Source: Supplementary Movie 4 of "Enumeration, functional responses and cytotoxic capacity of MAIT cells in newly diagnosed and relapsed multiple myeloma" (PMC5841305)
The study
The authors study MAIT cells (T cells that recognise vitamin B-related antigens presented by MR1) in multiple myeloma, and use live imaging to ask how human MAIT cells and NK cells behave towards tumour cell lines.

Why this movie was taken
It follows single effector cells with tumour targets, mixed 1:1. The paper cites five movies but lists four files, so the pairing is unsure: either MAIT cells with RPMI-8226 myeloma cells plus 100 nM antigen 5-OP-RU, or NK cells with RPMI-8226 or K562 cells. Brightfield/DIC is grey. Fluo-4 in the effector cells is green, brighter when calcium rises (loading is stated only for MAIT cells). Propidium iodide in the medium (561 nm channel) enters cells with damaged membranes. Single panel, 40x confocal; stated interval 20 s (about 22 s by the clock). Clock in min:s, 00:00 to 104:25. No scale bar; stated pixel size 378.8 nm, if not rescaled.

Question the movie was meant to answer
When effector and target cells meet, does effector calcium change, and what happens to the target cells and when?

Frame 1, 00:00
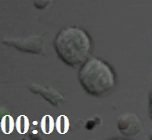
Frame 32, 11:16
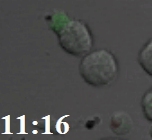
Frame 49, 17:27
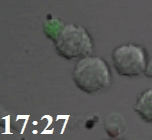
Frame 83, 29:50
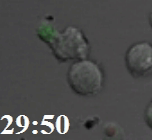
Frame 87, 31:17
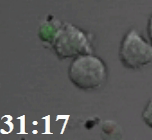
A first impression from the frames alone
Sudden whole-cell calcium-like flash in the first target about four minutes after contact. Seen (recorded in the notes; the peak falls between contact-sheet frames): the target's whole outline brightens in the Fluo-4 channel at about 04:43, halves within one frame and is nearly back by about 07:00. The effector stays distinct and the touching tumour cell does not change. Established: brief perforin-dependent calcium influx can mark a lytic hit without propidium iodide entry. Inference: this is the moment of the hit, long before any morphological death. It was unexpected because dye loading is stated only for effectors. Store release or a death-receptor or mechanical calcium signal in the target remains possible.

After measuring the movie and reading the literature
Tumour cell flashes with calcium before it dies
About four minutes after a killer T cell attaches, the whole tumour cell briefly brightens in the calcium dye and is visibly dying roughly 27 minutes later; a clear flash was seen in two of four killed tumour cells filmed close up, with a third likely but partly covered by the killer cell.

The cause of the flash is untested: no perforin block, calcium-free medium or separate target reporter is available, and the attempted control on untouched cells in Movie 1 failed.

What is seen is firm. A MAIT cell touches a myeloma cell at about 00:43. Four minutes later the whole myeloma cell brightens in the Fluo-4 channel. In the half facing away from the MAIT cell, green excess climbs from 3.7 to 18.4 over three frames, halves in the next, and is near baseline by 07:16, with two bumps on the way. Baseline is 3.85 +/- 0.86, and the touching tumour cell stays within its usual range. Green over the pair rises by about 70-80%, the bright pole stays separate, and the plateau ends at the target's far edge, so smeared effector signal is unlikely. No propidium iodide rise stands out.

Does it repeat? Of four killed targets filmed closely, two show it clearly: this one, and the Movie 2 target, whose green doubles in one 20 s frame while two control cells stay flat. A third, the next victim here, lights up across its outline between frames 170 and 171; the lit area grows from 8 to 13 um and shrinks again. But the MAIT cell moves onto it then, and its signal does not return to baseline, so this event is confounded. The fourth, an NK target, shows no sharp flash, although it carries little dye and is overlapped by bright NK cells. Movie 2's target also rises a second, slower time, so one flash per victim is not supported.

The three MAIT-killed targets are dying about 27, 28 and 24-25 min after their flashes. Both main-movie targets look ruffled earlier, so the delays are approximate.

The best reading is a brief calcium rise in the target. A perforin pore is the likeliest cause by inference: other work found target transients strictly perforin-dependent with a median of 30 s, and a 29 min lead over caspase-3 activity. Store release, death-receptor, mechanical or spontaneous signals remain possible.

Fig 7C shows the 4:43 frame without comment and labels 61:51 "2nd MAIT Ca2+ flux", with the arrow on the tumour cell. The pixels suggest that label may include the target's own signal. The passages read describe calcium only in effectors. The figure also identifies this file as the MAIT serial-killing movie.

The phenomenon is known for mouse CTLs (PMC7681101, PMC8410835). What is left as new is a small human MAIT case.

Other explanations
1. Effector spread over the target, or out-of-focus effector light (about 0.08 for target 1; about 0.3 for target 2). Against, target 1: total green rises by about 70-80%, the pole stays separate, the plateau stops at the target edge. For: the effector dims and stretches just afterwards, and the effector moves onto target 2 around frames 171-176. In Movie 2 no separate effector is visible at frame 33.
2. Store release, death-receptor or mechanical signal in the target (about 0.2). Not excluded; early timing fits these too.
3. Spontaneous tumour calcium spike (about 0.1). PMC7681101 reports such spikes under 30 s. Against: none in untouched target 2 over frames 1-80, nor in two Movie 2 control cells in the windows measured. These are 3 cells only, and the larger Movie 1 control failed.
4. Dye transfer or gap-junction leakage as the flash itself (about 0.03). Against: it falls back within minutes.
5. Display scaling, splice or saturation (under 0.02). Against: neighbour and background are unchanged.

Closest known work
Nearest: PMC7681101 (opened). OT-I CTLs cause prolonged calcium influx (>30 s) in B16 tumour cells, 29 +/- 2.4 min before caspase-3 activity in vitro and about 40 min before apoptosis in vivo. Same: early target transient, similar lead to death. Differs: mouse CTLs, genetic sensors, caspase readout.
PMC8410835 (opened): perforin-dependent transient target Ca2+ events (median 30 s), 90% followed by survival in B16F10. Same: brief target signal at effector contact. Differs: mouse CTLs, GCaMP6s, perforin control, mostly survival.
PMC10533871 (opened): gamma-delta T serial killing; no target calcium in passages found.
PMC3171411 (abstract only): perforin pores not observed by propidium iodide uptake.
Left as new: only that it is seen with human MAIT cells and myeloma targets; I found no such report in a limited search.

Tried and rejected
Effector spread as the cause in target 1. Propidium iodide bleed-through. Global scaling. Movie 1 search for flashes in untouched cells: the first detector returned mostly effector clumps and already green or dying cells; a stricter one gave one candidate and crashed before display, and had no positive control, so neither counts. Movie 3: target green drifts up about twofold around frames 36-43 and 52-56 with NK cells overlapping and little target dye. Dropped after checking: one brief flash per victim (Movie 2 rises twice), and a firm claim that the published label is wrong (target 2 is confounded). No further test was run for this revision because the call budget was nearly spent.

